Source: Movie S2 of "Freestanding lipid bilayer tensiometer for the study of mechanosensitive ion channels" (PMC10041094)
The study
The authors build an instrument that applies a known pressure across an artificial lipid bilayer spanning a round hole in a plastic partition between two aqueous chambers. They obtain membrane tension from pressure and bilayer curvature, and use it to study reconstituted ion channels. There are no cells.

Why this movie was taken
It documents the pressure-pulse protocol. One bilayer, formed from lipid in decane, receives pulses of increasing size from 1 to 5 mmH2O. In the methods, each pressure is held for 6 s, then returned to zero for 6 to 8 s. The view is a single greyscale panel, apparently transmitted light, with no fluorescent marker. The bilayer lies inside the hole, surrounded by a torus of decane and lipid (Plateau-Gibbs border). Scale bar 50 µm. No clock is printed; frame interval and playback speed are not given. The lipid mixture, and whether channels are present, are not stated for this movie.

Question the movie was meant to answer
How do the bilayer and its surrounding border look and behave during and between short pressure pulses of increasing size?

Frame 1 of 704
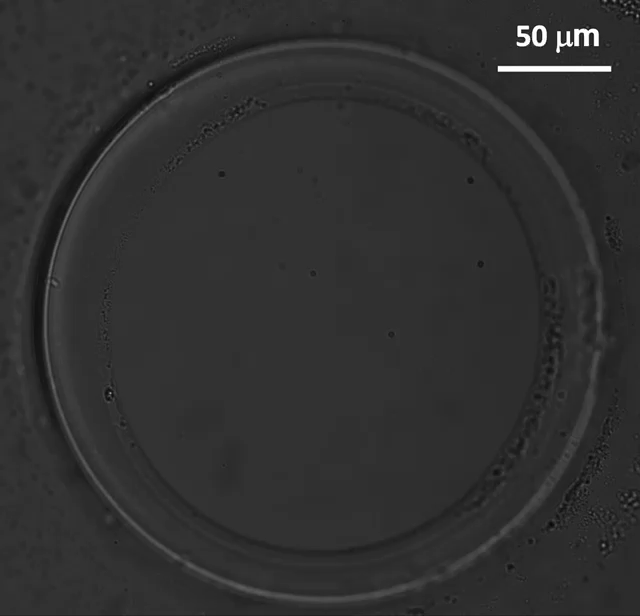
A free-standing lipid bilayer, two leaflets thick, separates two aqueous chambers across a hole about 245 µm wide in a plastic partition. The bilayer fills the smooth central disc, roughly 190-200 µm across. It joins the plastic through the Plateau-Gibbs border, a ring of decane and lipid that anchors the film and is in contact with it as a reservoir. At rest, the film's tension comes from the balance of interfacial forces where its two leaflets separate into the border's monolayers. Pressure on one side should bow the bilayer into a cap, and by Laplace's law its tension is half the pressure times the radius of curvature. The pulses, about 10 to 50 Pa, therefore ask whether the bilayer gains area by stretching or by drawing lipid from the border, and whether it recovers.

The bilayer looks intact: its rim is sharp and almost circular, and the disc is featureless apart from a few dark specks, which may be dust in the light path, particles or solvent microlenses. Droplet-like material, probably trapped solvent or lipid aggregates, lies along parts of the border, most densely on one flank, so the reservoir is uneven. A face-on view cannot measure curvature directly, so one frame does not tell whether the film is flat at rest or already bowed by the first pulse.

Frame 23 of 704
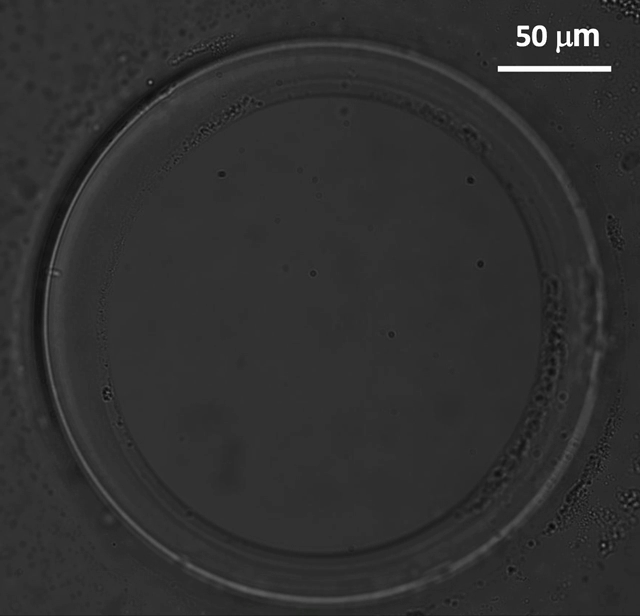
The bilayer is widening, probably because the first and weakest pulse (1 mmH2O, about 10 Pa) is already pressing on it and border monolayers are zipping together at its rim. In the study's companion recording, a bilayer widens in the same way for as long as 4 mmH2O is held. Here the rim creeps outward by about 1.3 µm on all sides, with no jump, at roughly 0.04-0.06 µm per frame, adding nearly 3% of projected area. Deposits just outside the hole on the densely loaded flank shift outward by about 1 µm, while those farther away do not move, so the fluid border layer flows with the rim and the partition stays put.

Vesicles with a fixed number of lipids tolerate only a few percent of extra area before rupturing, whereas in solvent-based films lipid can enter from the Plateau border [PMC9959114]. Recruitment is therefore the likelier source, though slow drift at rest cannot yet be excluded. The bilayer remains intact. The sharpest dark specks keep exactly the same positions, so they are probably dust in the light path; some fainter ones drift.

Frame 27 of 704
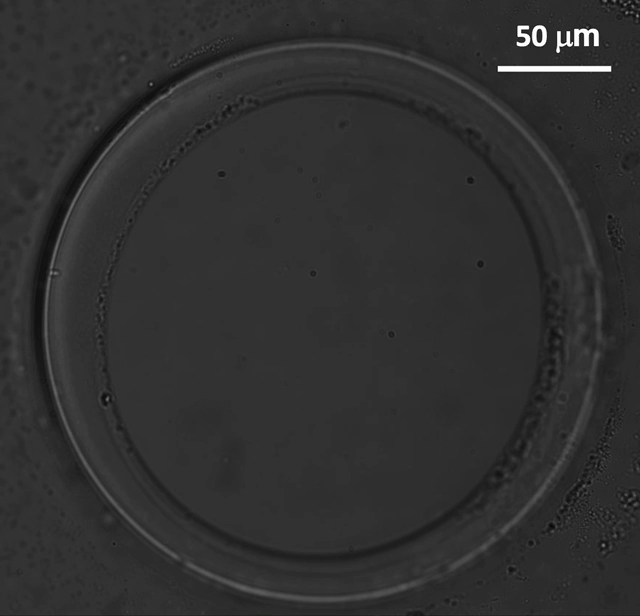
The first pressure has probably just been released, and the bilayer is returning toward its resting plane. The border changes within a few frames: the rim becomes broader and darker, droplets on the sparsely loaded flank sharpen, and the dense deposits on the opposite flank blur. Lipid deposits on the plastic far from the hole stay equally sharp, so the microscope was not refocused; the film and border themselves have probably shifted or tilted along the viewing axis.

The outline steps outward a little more, by about 1 µm in diameter. This need not be new area: as a bowed film flattens it stops pulling the border out of plane, which can move the visible rim. Even a cap raised by 10 Pa would be shallow, about 5-10 µm at a tension of 2-4 mN/m, with about 1% of hidden area.

The droplet on the rim slides about 2 µm along it, showing that the border is fluid. The bilayer stays intact. A pressure step upward would also be abrupt, so which way the pressure changed is inferred from the widening that came before.

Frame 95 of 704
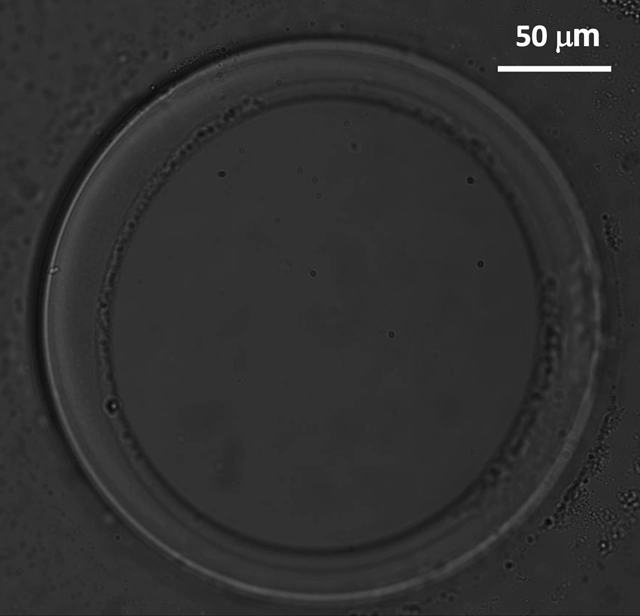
The bilayer draws in during what is probably the rest after the first pulse. Its rim creeps inward quickly at first and then levels off, with a decay constant of about 31 frames. Its diameter falls by roughly 5 µm, about 5% of projected area. The rim droplet on the sparsely loaded flank moves with it, a few micrometres inward and along the border, and stops by about halfway through. This decelerating approach to a plateau fits the viscous decane-lipid border settling once nothing holds it open.

The lost area has probably unzipped at the rim back into border monolayers, reversing the recruitment under load. Deposits just outside the hole also move inward by about 1 µm while those farther away stay still, so a layer of solvent and lipid probably flows back over the lip. The rim ends slightly inside its position in the first frame, as expected if the recording began with the first pulse already under way.

Specks drifting within the disc suggest that the intact film, or the water beside it, remains mobile. The rim keeps its dark, broad look throughout, so no new pressure step is evident.

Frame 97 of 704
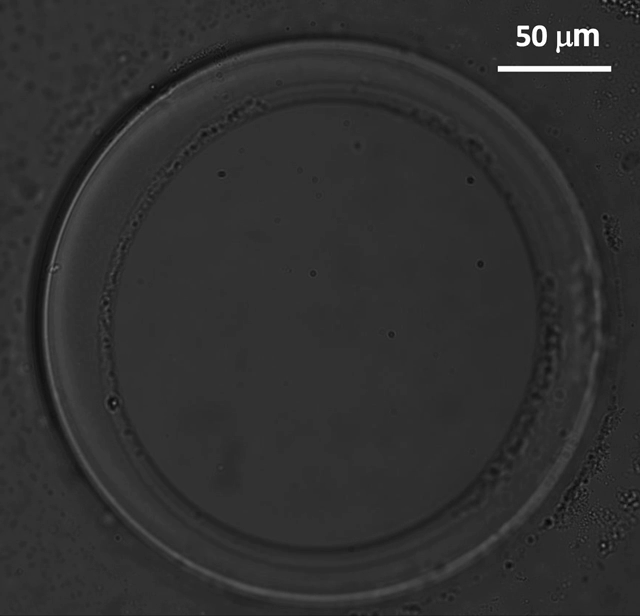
The bilayer has probably just taken the second pulse, nominally 2 mmH2O or about 20 Pa, and is bowing out of plane. The border switches within about two frames: its dark rim becomes thinner and fainter and the dense droplet deposits begin to sharpen, reversing the optical change at the first release. A free speck near the top of the disc steps about 1.5 µm sideways and starts to lose contrast, while fixed dust and distant deposits stay sharp. The film, or water next to it, is therefore moving along the viewing axis. The timing fits too: the border spent about 68 frames drawing in, a plausible 6-8 s rest.

The outline steps inward by about 0.8 µm all round, and the rim droplet with it. That is about 1.5-2% of projected area, but the film is probably not losing lipid so fast; bowing pulls the border out of plane and shifts the visible rim. At a tension of 2-3 mN/m the cap would be some 16-26 µm deep, which a face-on view hides. The bilayer stays intact.

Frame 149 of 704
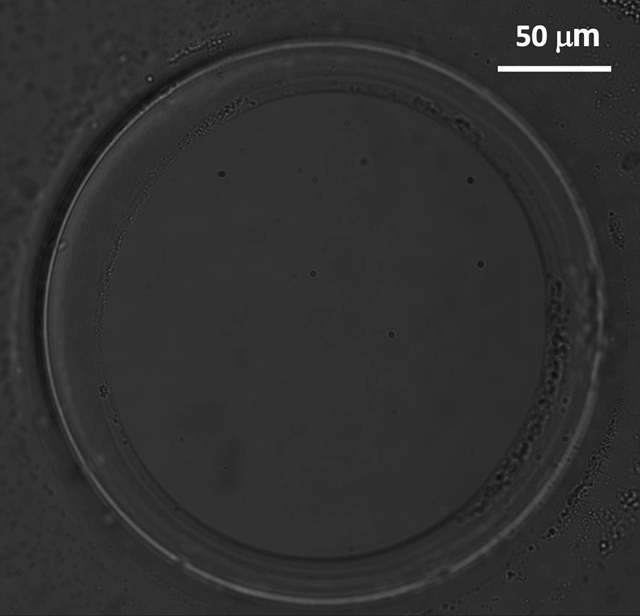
The bilayer spreads under the second pulse, most likely as border monolayers zip together at its rim. Its projected diameter grows by about 9 µm, roughly 9% in area. Most of this is a gradual creep, about 0.07 µm per frame in radius and faster early than late, which is quicker than under the first pulse. Such a gain is beyond what a film of fixed lipid number survives, so most of any real gain must be lipid drawn from the border, and the bowed film probably has still more area than its outline shows. Viscous flow of decane and lipid probably sets the slow pace.

The rim droplet on the sparsely loaded flank moves about 4 µm outward and 4-5 µm along the border. A small body at the hole edge, which hardly moved during the preceding rest, also slides some 10 µm along the edge. Deposits just outside the hole shift outward by about 2 µm while distant ones stay put.

In the last few frames the outline steps outward by about 1.5 µm in radius. This abrupt end to a smooth creep is probably the first sign that the pressure is falling. The film remains intact.

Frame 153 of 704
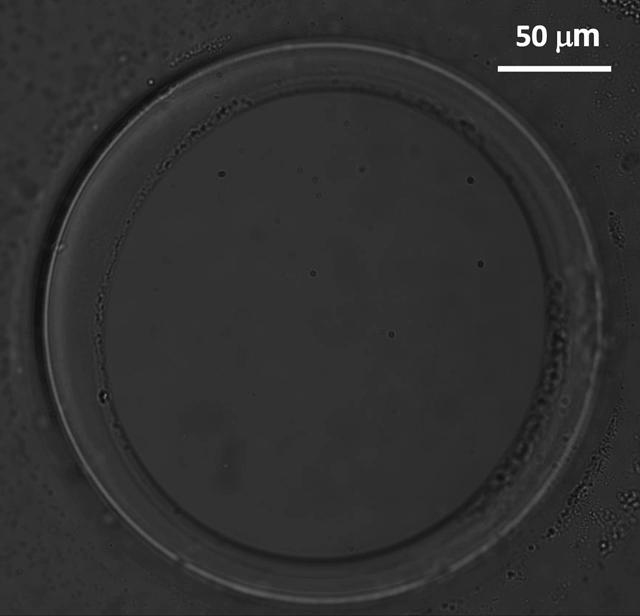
The second pulse has probably just ended, and the bilayer is settling back to a flat film. The border repeats the first-release pattern within two to four frames: its rim darkens and broadens, droplets on the sparsely loaded flank sharpen, and the dense deposits opposite blur. This comes about 125 frames after the first release, which suits five pulses in 704 frames, and the pulse lasted about 50-56 frames against a rest of about 68, matching the stated 6 s and 6-8 s.

The outline, which had stepped outward just before, now barely changes, by less than 0.5 µm in diameter. At 2-3 mN/m a 20 Pa cap holds about 3-7% more area than its outline. A flattening film must return that surplus, and with no folds visible it probably unzips into border monolayers, although this exchange is inferred.

The rim droplet slides about 2-3 µm along the border. A speck in the disc, blurred during the pulse, sharpens again and shifts about 4 µm, so the film or the water beside it has moved back along the viewing axis. The bilayer remains intact.

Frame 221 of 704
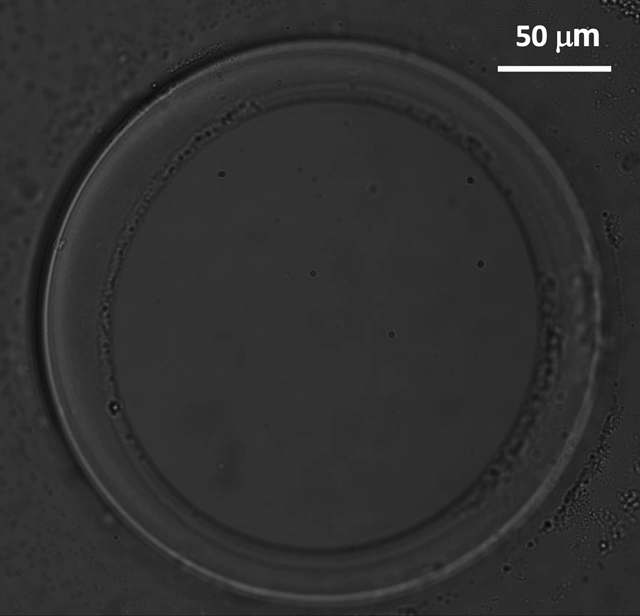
The bilayer contracts while at rest after the second pulse, fast at first and then nearly levelling, as after the first, with a decay constant of about 24 frames. Its diameter falls by about 8-9 µm, some 8% of projected area, which undoes most of what the pulse had added. The rim droplet moves about 5 µm inward and 5-6 µm along the border. Viscous reshaping of the decane-lipid ring remains the likely brake, as bilayer at the rim unzips back into border monolayers.

Deposits just outside the hole move inward by 1-2 µm while distant ones stay put. The small body at the hole edge, which slid during the pulse, now stands still, so it does not simply follow the rim back. A speck in the disc stays in focus and drifts about 10 µm, in the film or the nearby water.

Before the last few frames, the rim has settled to the same radius as at the end of the previous rest, within about 0.2 µm, so the film's resting size has been restored. At the very end the dark rim thins and pales with a small inward step, so the third pulse has probably just begun. The film remains intact.

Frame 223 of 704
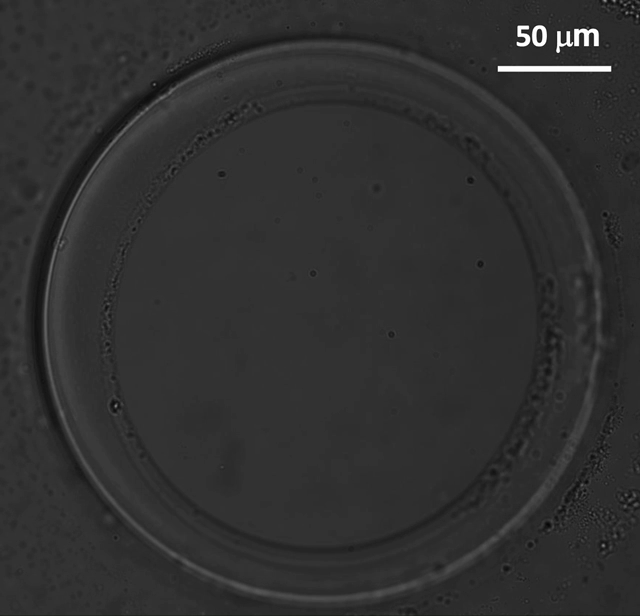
The bilayer is probably still bowing as the third pressure, nominally 3 mmH2O or about 30 Pa, takes hold. Over these two frames the border continues the optical change begun just before: its dark rim thins and pales, and droplets on the sparsely loaded flank become finer and fainter. This repeats the second onset, while dust and distant deposits stay sharp, so the film and border are moving along the viewing axis.

The rim steps inward by a further 0.3 µm or so, up to about 1 µm in places, carrying its droplet along. At a tension of 2-3 mN/m the cap should be roughly 26-43 µm deep and need about 7-19% more area, far beyond elastic stretch. The border would have to supply that lipid, which this view cannot show. One free speck moves about 1.5 µm, mostly sideways, so it does not trace flow toward the rim. The film stays intact, and outward spreading of the rim has not yet begun.

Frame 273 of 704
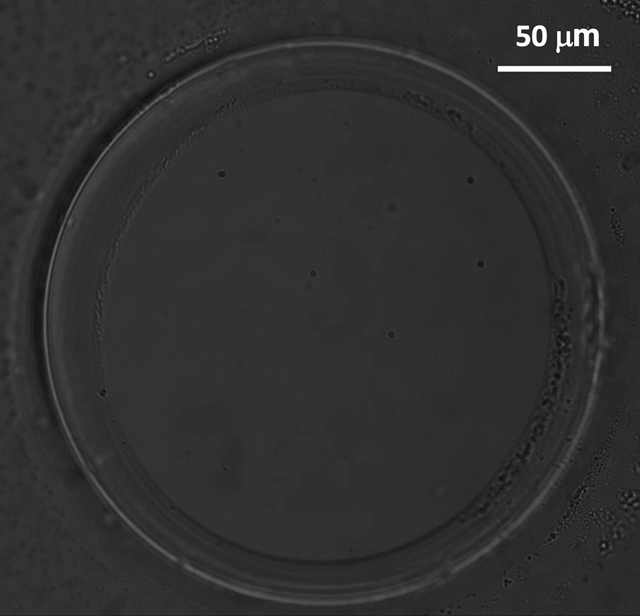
The bilayer spreads outward under the third pulse, probably as border monolayers zip together at its rim. Its diameter grows by about 11 µm, some 12% in projected area, more than under the second pulse. Vesicle membranes usually rupture at 1-5% stretch [PMC4607938], so any real gain must come mostly from the border.

The rim creeps at about 0.09 µm per frame, slowing by about a quarter without reaching a plateau; its droplet slows more, then both step outward by 1-1.5 µm in the last few frames. That step repeats the end of the second pulse and probably marks the start of release. Altogether the droplet travels about 5-6 µm outward and 5-6 µm along the fluid border, and a small body at the hole edge resumes its slide, some 10 µm in the same sense as before. Deposits just outside the hole move outward by 2-4 µm while distant ones stay put.

A free speck in the disc moves about 7 µm sideways and steadily loses contrast, so the film, or water beside it, probably keeps moving out of the focal plane as the cap grows. The film remains intact.

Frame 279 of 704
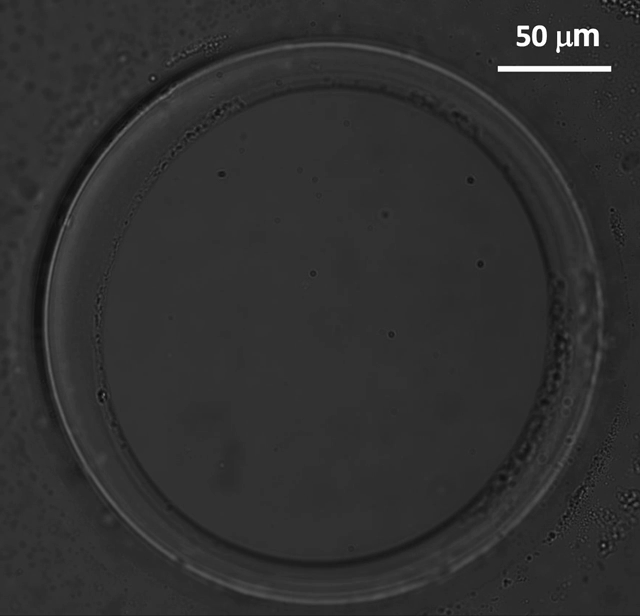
The third pressure has probably just been released, and the bilayer is flattening. The border repeats the release pattern about 125 frames after the second: its rim darkens and broadens, droplets on the sparsely loaded flank fade then sharpen, and the dense deposits opposite blur. The change starts within two frames and is still filling in later, so this release looks slightly slower than the first.

The outline gains only another 0.4-0.7 µm in diameter, peaks and starts to turn inward. At 2-3 mN/m, a 30 Pa cap would hold about 7-19% more area than its outline. As the film flattens, that surplus must go somewhere, and with no folds visible the border probably takes it up by unzipping, faster than the ring itself can reshape. The rim droplet shifts about 1-2 µm. The speck that had blurred sharpens again and steps back about 4-5 µm, so the film or adjacent water has returned along the viewing axis, while dust and distant deposits do not change. The bilayer stays intact.

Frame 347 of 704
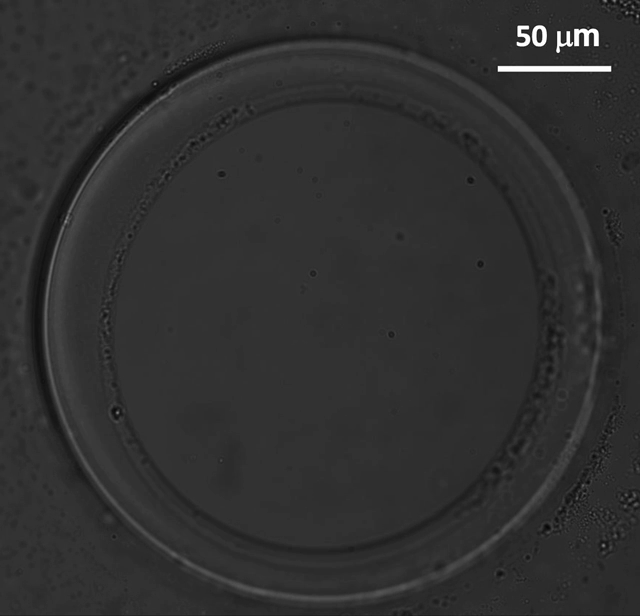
The bilayer's outline contracts during the third rest while its fluid border slides inward around it. The diameter shrinks by about 11 µm, or 11% of projected area, against some 5% and 8% in the first two rests, so the recovery grows with the pulse before it. The rim and its droplet, which ends about 6 µm inward and 7-8 µm along the border, slow over roughly the first half, with a decay constant of about 28 frames, as expected of viscous decane and lipid.

Because the film is probably flat now, its outline should be close to its true area. Just before the last few frames its radius is within 0.2 µm of that at the ends of the first two rests. Each pulse has therefore been fully repaid, and the film has not kept recruited lipid.

Deposits near the hole move inward by about 2 µm while those farther out stay put, which favours a decane-lipid layer flowing over the hole's lip. The body at the hole edge again stands still.

By the end the rim has thinned and paled with a small inward step, about 70 frames after release, so the fourth pulse has probably just begun. The film remains intact.

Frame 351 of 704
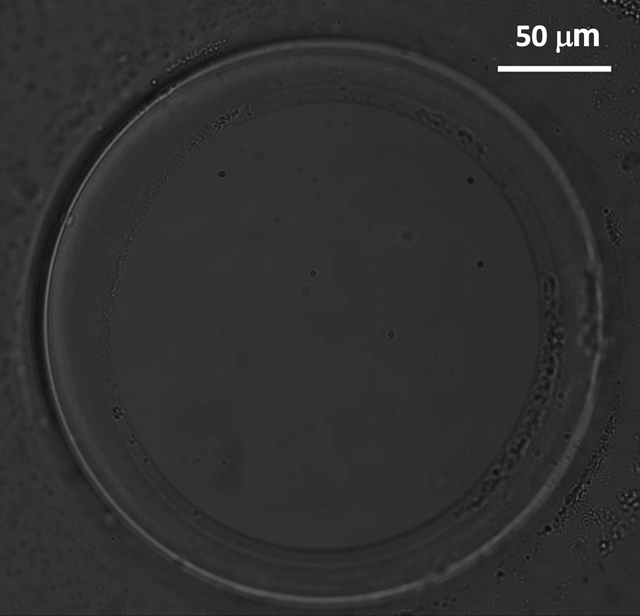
The bilayer is probably bowing as the fourth pressure, nominally 4 mmH2O or about 40 Pa, takes hold. The border's rim thins and pales while droplets on the sparsely loaded flank lose contrast and the dense deposits opposite sharpen. The change is already under way in the first frame and continues through the interval, so this onset looks more gradual than the second.

The outline completes a small inward step and then turns: by the last frames the rim is already moving outward, by about 0.3-0.5 µm in radius, so recruitment from the border has probably started. Holding 40 Pa across a film about 98 µm in radius needs a tension of at least about 2 mN/m, the value for a hemisphere; at 3 mN/m the cap would be about 35 µm deep with some 13% hidden area.

A free speck steps about 3 µm sideways while blurring, probably carried by the film or nearby water as it moves along the viewing axis; dust and distant deposits stay sharp. The bilayer remains intact.

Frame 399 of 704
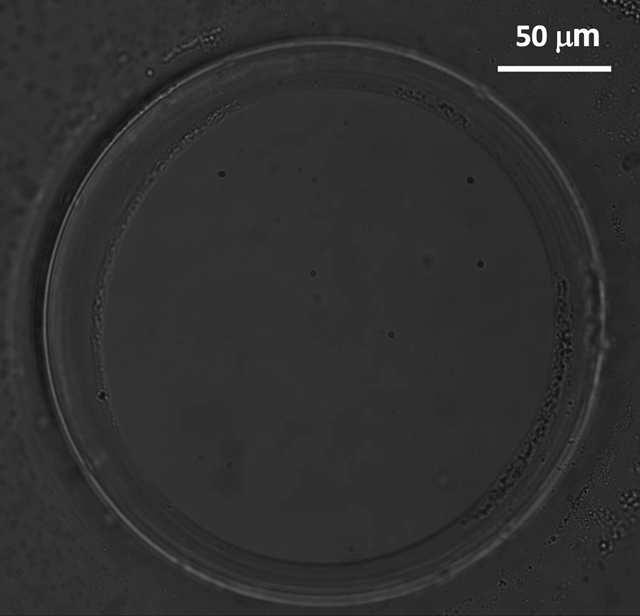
The bilayer spreads outward under the fourth pulse, probably as border monolayers zip together at its rim. Its diameter grows by about 13 µm, roughly 13% in projected area, at about 0.11 µm per frame in radius, a little faster than under the third pulse. The rim droplet travels about 5-6 µm outward and 6-7 µm along the fluid border, and the body at the hole edge again slides about 9 µm onward. Deposits on the plastic near the hole move outward by 2-3 µm or more, while those farther away stay put, supporting a decane-lipid layer that flows back and forth over the lip.

The spreading slows but never stops, so the film has not reached a balance with this pressure within the pulse. A free speck shifts about 10 µm sideways and fades further out of focus than under the third pulse, which suggests a deeper cap.

In the last few frames the rim and droplet advance abruptly by about 1-2 µm while the dense deposits are still sharp. As at the ends of the second and third pulses, this is probably the first sign of release. The bilayer remains intact.

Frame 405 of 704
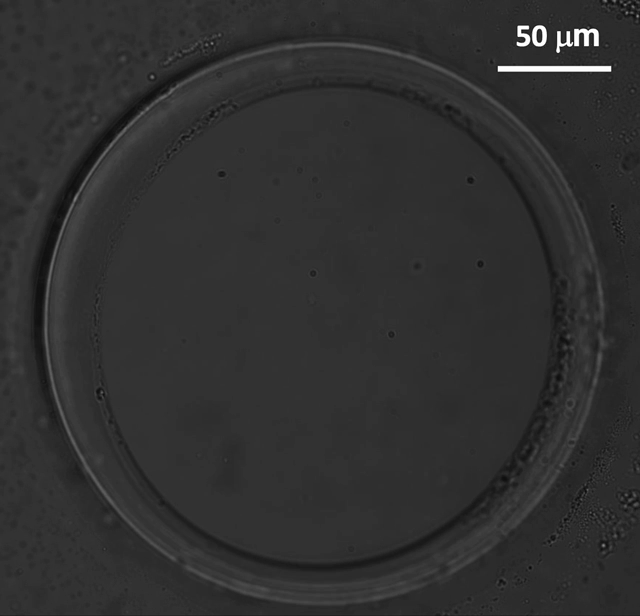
The fourth pressure has probably just been released, and the bilayer is flattening. The border repeats the release pattern about 125 frames after the third: droplets on the sparsely loaded flank fade then sharpen, the dense deposits opposite blur, and the rim darkens slightly at first, then strongly in the last two frames. The outward jump begun just before continues for about two frames, then the outline turns and shrinks back, so its width at the end is almost the same as at the start.

The film has survived a pressure that tests its tension. On a film about 104 µm in radius, 40 Pa needs at least about 2.1 mN/m to be held, otherwise the cap would pass a hemisphere and run away. If the nominal pressure arrived in full, the tension was at least that.

A free speck sharpens and steps back about 5 µm, in the film or nearby water, reversing part of its shift during the pulse. The surplus area of the cap has probably gone back into the border, since no folds appear.

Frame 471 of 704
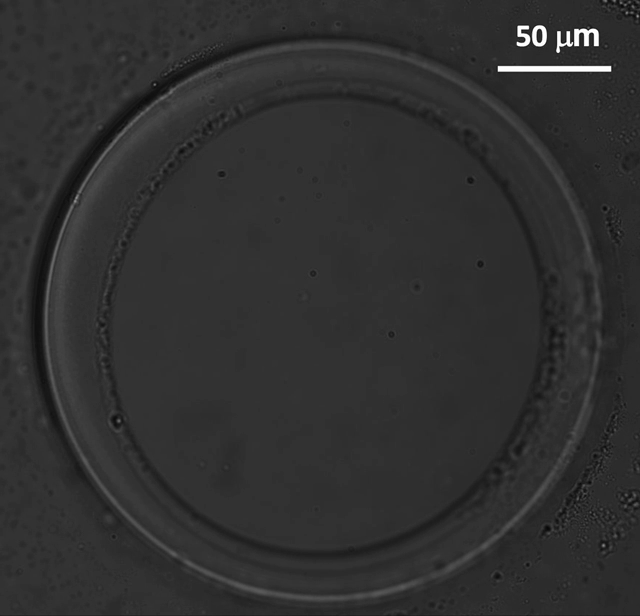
The bilayer stays intact and contracts through the fourth rest while its decane-lipid border slides inward, quickly at first and still creeping near the end, with a decay constant of about 26 frames. The film's diameter falls by about 10-11 µm, some 10% of projected area. It ends about 1 µm larger in radius than after the earlier rests, so recovery from this larger pulse is not quite complete.

The rim droplet travels about 14 µm, mostly along the rim, farther than before, and droplets on the sparsely loaded flank form a broader, more continuous band. The border therefore rearranges even though the film nearly regains its size. Deposits just outside the hole move inward by about 2 µm or more while those farther out stay put, again favouring a fluid layer drawn back over the lip. The body at the hole edge hardly moves.

A free speck stays sharply in focus throughout and drifts slowly, as in the other rests, consistent with a film lying flat in its resting plane. No new pressure step is evident yet.

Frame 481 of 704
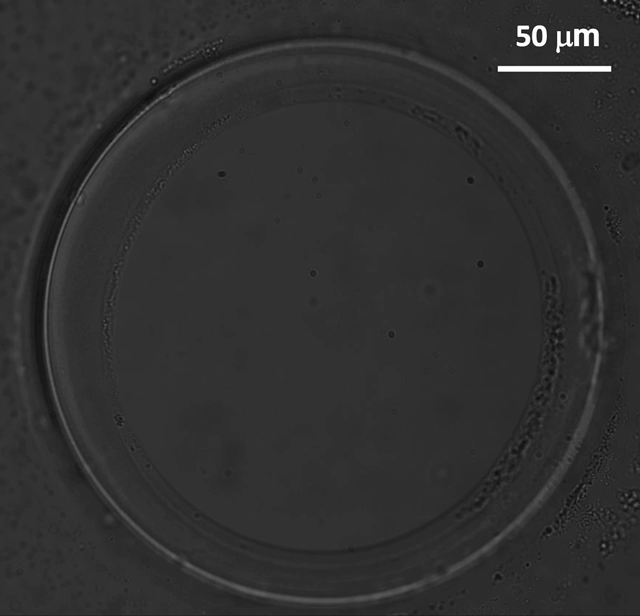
The bilayer has probably just taken the fifth and largest pulse, nominally 5 mmH2O or about 50 Pa, about 70 frames after the previous release. The border's dark rim thins and pales while the dense deposits sharpen. This takes most of the ten-frame interval, whereas the second onset took about two frames.

The decane-lipid ring does not move as one rigid piece. On the sparsely loaded flank, the middle stretch of droplets loses contrast first and regains it as the stretch farther along the rim fades, suggesting that the border tilts as the film pulls on it. Deposits far from the hole stay equally sharp, so this is not refocusing.

The rim first steps inward by about 1.5 µm in radius, the largest such step so far, and then turns: in the last two frames it moves outward by almost 1 µm, so spreading has already begun. A free speck steps about 6 µm sideways and blurs strongly, twice the shift seen as the fourth pulse took hold, as expected if the film bows farther. The bilayer remains intact.

